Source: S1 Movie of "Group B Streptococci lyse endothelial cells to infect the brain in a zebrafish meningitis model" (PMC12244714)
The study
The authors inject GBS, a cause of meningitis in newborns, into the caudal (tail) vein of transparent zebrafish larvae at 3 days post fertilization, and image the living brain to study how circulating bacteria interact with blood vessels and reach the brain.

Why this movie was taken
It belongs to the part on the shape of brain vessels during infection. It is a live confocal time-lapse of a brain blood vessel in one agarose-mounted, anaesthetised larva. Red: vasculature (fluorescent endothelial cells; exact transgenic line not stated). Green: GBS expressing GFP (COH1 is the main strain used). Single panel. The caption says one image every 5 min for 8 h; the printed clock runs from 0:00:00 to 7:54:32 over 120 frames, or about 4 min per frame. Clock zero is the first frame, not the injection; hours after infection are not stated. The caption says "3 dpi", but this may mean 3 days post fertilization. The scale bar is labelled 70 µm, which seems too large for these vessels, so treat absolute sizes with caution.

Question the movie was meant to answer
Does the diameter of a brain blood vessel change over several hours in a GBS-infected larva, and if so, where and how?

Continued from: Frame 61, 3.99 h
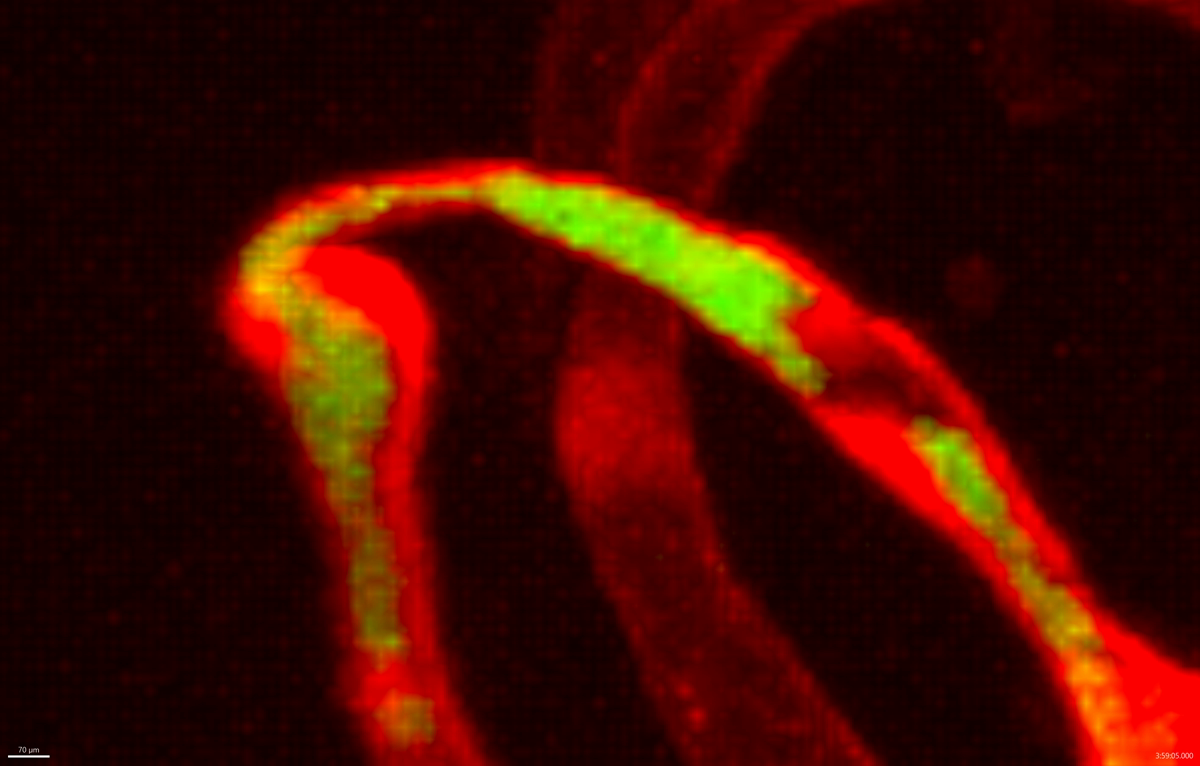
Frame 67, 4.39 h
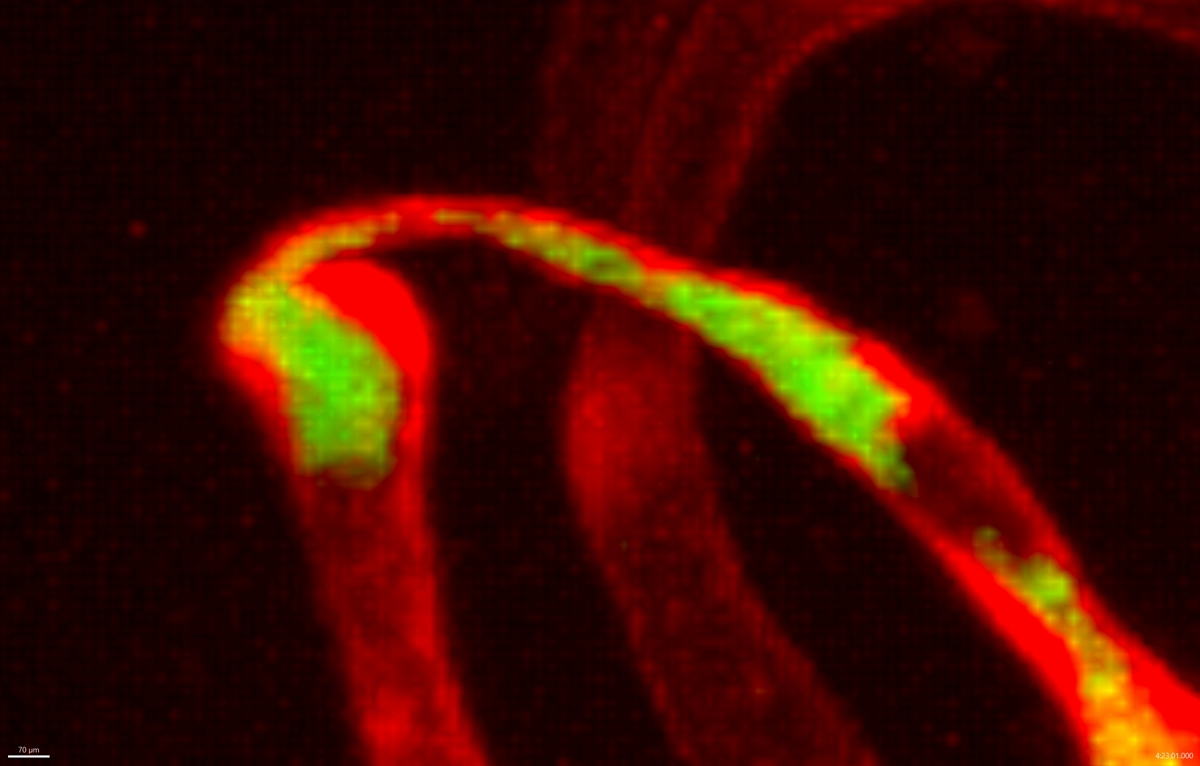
Pressure or wall tone again changes abruptly in the infected vessel, reopening the limb below the bend. Through 4.12 h GBS runs down the slim limb; by 4.19 h that column is gone, a blunt GFP mass fills the bend, and the limb is about a quarter wider with a GFP-free lumen. Bend and limb together keep nearly the same GFP signal across the switch, so the bacteria were mostly drawn back and compacted rather than washed away or killed. Like the reopening at 3.72 h, this shows the narrowing is reversible. The bend mass then brightens and lengthens slightly back down the limb.

The crown plug shifts steadily toward the far junction and its rear thins to a thread as the crown narrows. Its front stays roughly the same distance from the thick endothelial body on the inner wall, so through 4.25 h the plug travels largely with the wall rather than along it. The span from bend to that body lengthens by about 15% in a quarter of an hour while the crown thins, as would a tube drawn out lengthwise. Migration of that endothelial cell or rotation into the image plane could mimic this, though the far column's head shifts the same way. The GFP-free pocket also reopens rather than closing, which weakens the idea of progressive wall collapse there.

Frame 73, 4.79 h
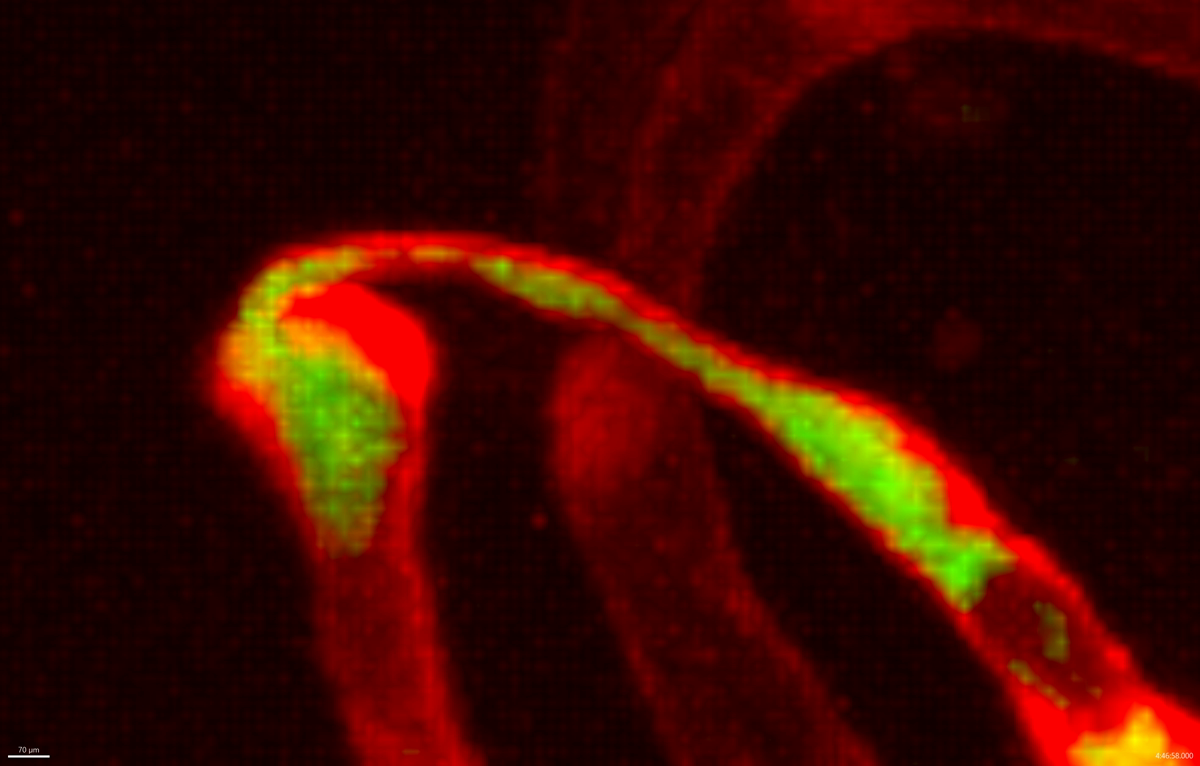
GBS at the bend behaves like a soft, deformable mass in a vessel whose pressure or tone still fluctuates. The bend balloons by up to about a fifth by 4.59 h as bacteria round up inside it, then scattered GFP appears down the limb, most clearly at 4.72 h. By 4.79 h the bend has recoiled, its mass has become a tapered wedge and most scattered GFP is gone, while GFP again extends from the bend into the crown. Filling followed by squeezing would explain this; bacteria were probably shed or pulled back, so the mass is neither sealed nor fixed.

In the arm, the plug keeps shifting toward the far junction and the vessel collapses to a thin neck behind it, while the rear limb shows no narrowing. An outer-wall endothelial thickening travels beside the plug's front, supporting sliding or stretching of the wall itself, though local tissue drift may add to it. The far column's head breaks into clumps from 4.65 h, leaving a looser GFP-poor gap. Narrowing therefore follows the plug along the arm rather than affecting the vessel uniformly.

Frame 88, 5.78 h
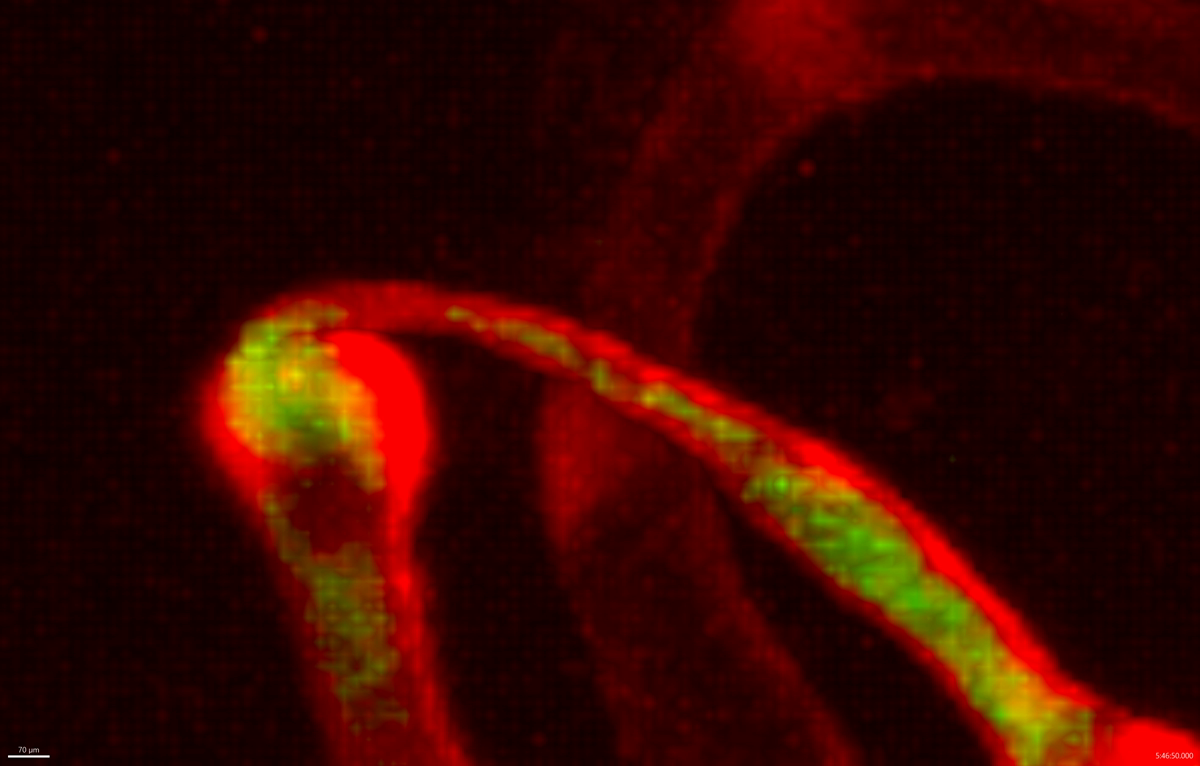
GBS in the arm closes the gap ahead of it. Strands bridge the GFP-poor space by 4.92 h, and the bacterial mass nearly fills the arm up to the far junction by 5.58 h. Its rear edges forward until about 5.2 h, then settles back, so by 5.78 h the plug has mainly lengthened at its front, through spreading, merging with the loose clumps or growth. It also becomes dimmer and more mottled, consistent with loosening, though depth or bleaching could contribute. GFP at the junction fades or leaves view.

At the bend, bacteria are squeezed into a compact mass at 4.98 h and a wedge at 5.12 h, rounding up between and again by 5.32 h. The limb slims during both squeezes, and scattered GFP occupies it mainly when the bend is rounded, supporting cycles of filling and squeezing; a tilt at 5.12 h may contribute. The bend loses more than a third of its GFP by 5.78 h, when a loose column lies in the limb beyond a GFP-poor gap.

The crown remains narrow but loses most of its GFP thread, and its wall does not collapse further. Narrowing there therefore persists without bacteria filling that stretch, while the arm stays wide around its plug.

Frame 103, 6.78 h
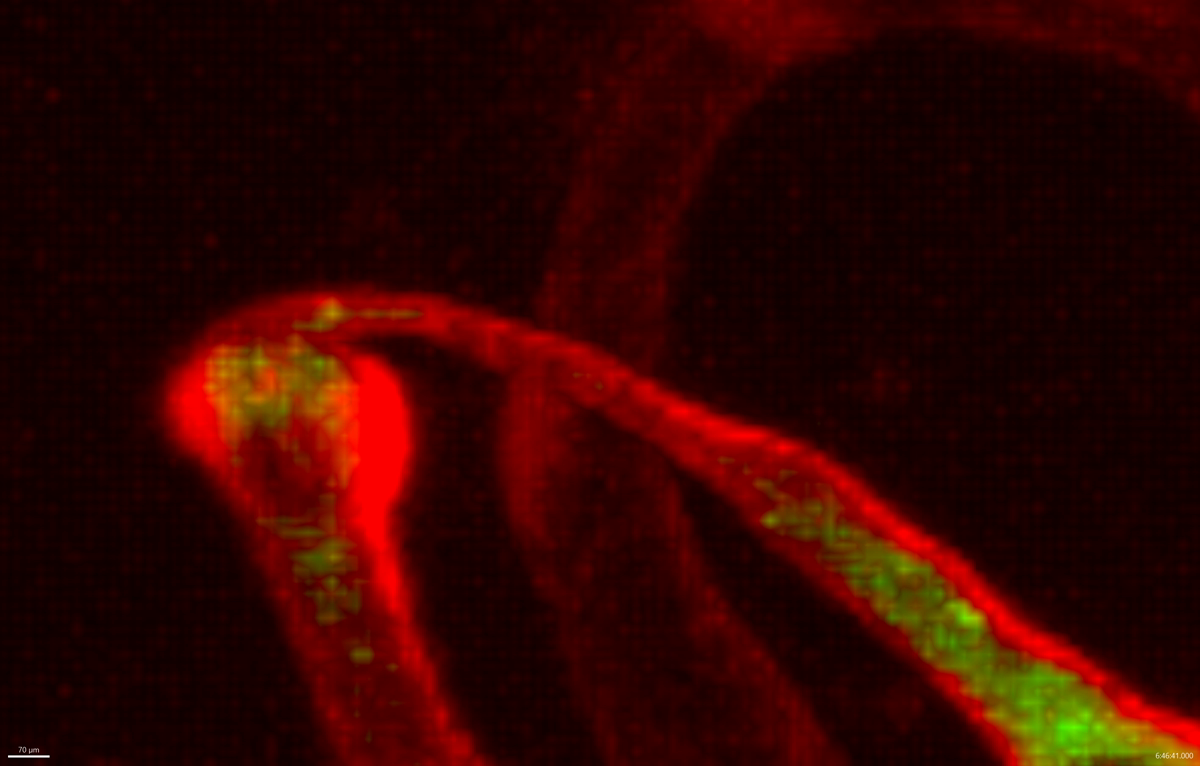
GBS is loosening at the bend while the arm plug is repeatedly pushed about. The bend loses more than half of its remaining GFP and turns patchy, hugging the walls around a darker core by 6.45 h. The arm's peak GFP holds steady, which argues against bleaching as the sole cause, so bacteria were probably shed, redistributed or killed, although depth could contribute. GFP in the limb below nearly vanishes at 6.65 h and returns from 6.71 h, so exchange there continues.

The thread behind the arm plug is largely gone by 6.11 h, with a brief return at 6.38 h. The plug's rear rounds up and retreats, opposite to the drift of the rear limb, while GFP brightens and fans out at the junction. The clearest displacement comes at 6.71 h. Within one frame the plug's rear half empties, the rest packs brightly against the junction, and a dense cap of GFP appears at the outer curve of the bend. By 6.78 h the cap is gone and bacteria already refill part of the arm. A pressure surge along the vessel fits this, because the neighbouring limbs hardly move; growth or crawling could not act so fast.

The crown and neck stay narrow after losing most of their bacteria, while the arm stays broad even where it briefly empties. The bend remains swollen, its outer endothelium thickening, so calibre loss is local, perhaps from low pressure or sustained wall tone.

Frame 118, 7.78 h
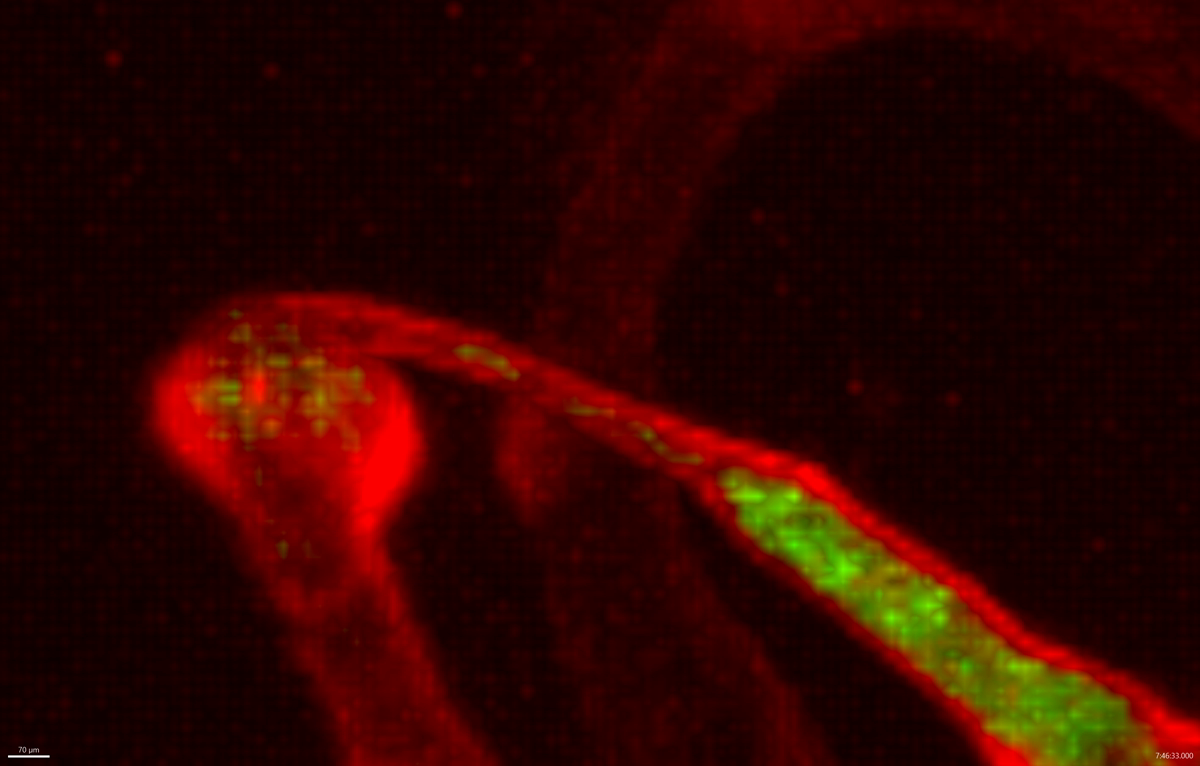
GBS in the arm shifts back toward the crown and packs more densely, so the push toward the junction I described was reversible. The plug first loosens into a tail along the neck by 7.11 h, and a separate clump lies there at 7.31 h. At 7.38 h the arm bows outward around its bacteria for one frame, then straightens, as a brief pressure pulse or jolt of the tissue would produce. At 7.51 h a beaded string runs from the plug along much of the neck, the farthest these bacteria reach back; by 7.58 h it is gone and the plug's rear has withdrawn. Such back-and-forth fits fluctuating pressure or wall squeezing. GFP signal in the arm rises by about half over the interval, consistent with compaction or refilling, perhaps growth, although depth may contribute.

The bend keeps losing bacteria: its mass breaks into scattered patches, and GFP in the limb below, still present at 7.58 h, is almost gone by 7.78 h. Sparse GFP specks in the crown and neck become a continuous streak at 7.64 h, which thins again by 7.71 h, so this narrow stretch still admits bacteria; their direction is unresolved.

The bend stays swollen above a slimmer limb, whose lumen looks less distinct by 7.78 h; endothelial bulging or tilt could explain this. The neck remains thin and the filled arm wide, so calibre still differs sharply along one vessel.

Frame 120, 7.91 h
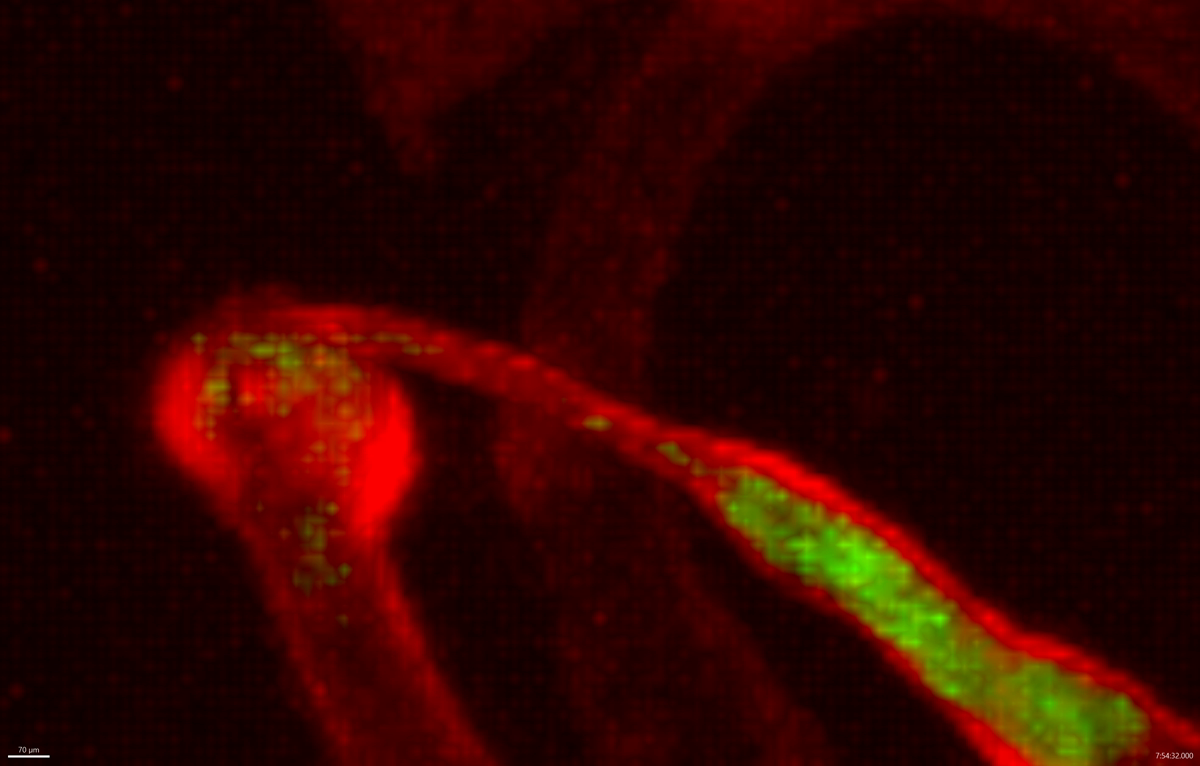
GBS is still being exchanged through the bend as the movie ends. By 7.84 h its scattered bacteria gather into an arc beneath the outer wall, with a broken chain into the crown and neck, while clumps reappear in the limb below. By 7.91 h the chain has thinned, but GFP persists in the limb, so its loss at 7.78 h was temporary. Flow or carrier cells could redistribute bacteria this fast; growth could not. The limb's lumen is also clearer again between its walls, which weakens the idea of lasting endothelial bulging there.

The arm plug stays packed and nearly in place, with a more tapered rear. A dim body enters the neighbouring tissue at 7.84 h and changes shape, possibly a motile cell, though its identity is unknown.

Over the movie, calibre changed locally and mostly reversibly, but the crown and neck end narrower, the bend swollen and the arm wide around its bacteria. Plugging and altered pressure or wall tone could explain this; without an uninfected control, infection is not proven as the cause.

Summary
Brain capillaries are endothelial tubes whose calibre depends on blood pressure, wall tone and endothelial cell shape. At 0 h the arching vessel was open, without convincing GBS, and it widened only briefly (0.2 h). GFP-labelled GBS gathered at the bend from about 1.2 h, within tens of minutes, so circulating bacteria or carrier cells were probably captured there. The arm widened briefly at 1.53 h. By 2.06 h bacteria formed a column beside an endothelial cell that rounded and probably divided at 2.26 h. By 3.06–3.12 h a plug nearly spanned the crown. It then lengthened and slimmed at nearly constant area and shifted along the arm with landmarks in the wall, while the crown and neck thinned behind it. The limb below the bend narrowed and reopened repeatedly (reopening at 3.72 and 4.19 h) as bacteria ran down it and were drawn back. By 5.58 h GBS filled the arm, where an abrupt surge displaced it at 6.71 h and a string reached back along the neck at 7.51 h. The bend lost GBS progressively from about 4.8 h but still exchanged bacteria at 7.91 h. Fluctuating pressure behind an incomplete blockage would fit; blood flow itself was not visible. Bacterial clogging of vessels is also common in pneumococcus-infected zebrafish [PMC4992281].

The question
Partly. The diameter of this vessel does change, unevenly. Comparing 0.00 with 7.91 h, the crown and neck end at less than half their starting width; most of that loss is present by about 4.8 h. The far arm ends wider around packed GBS, and the bend is modestly swollen. Other changes reversed: arm widening at 1.53–1.79 h, and the limb's repeated narrowing from 3.59 h. The rear limb showed no narrowing through about 4.8 h, supporting local change, but its apparent width rose as it dimmed and blurred, making it a weak control. Rotation, focal drift or lengthwise stretching could affect some widths. One vessel, without an uninfected control, cannot show that GBS caused this.

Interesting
1. The crown and neck stay thin after losing most GBS (5.78–7.91 h). Low pressure, sustained constriction or lengthwise stretch could explain this, since the span from bend to an inner-wall endothelial body grew by nearly half between 3.06 and 4.25 h. I am fairly confident of the narrowing, not its cause. Labelled red cells, mural cells and endothelial junctions, plus a vasodilator, would help separate these.

2. A sharp-edged, GFP-free pocket separates two bacterial columns (3.32 h), shifts with the plug, then fills by 5.58 h. Trapped plasma or unlabelled blood cells could occupy it, suggesting stagnant blood. Confidence is moderate; injected fluorescent dextran with labelled erythrocytes, platelets and leukocytes would test it.

3. The endothelial mass under the crown rounds, furrows and flattens into two bodies (2.06–2.66 h), and the lumen beside it reopens as it flattens. This resembles endothelial division in zebrafish trunk vessels [PMC4610218], so some calibre change may be developmental. I am confident of the separation and fairly confident of division. Nuclear and junction reporters, in infected and uninfected larvae, would settle it.

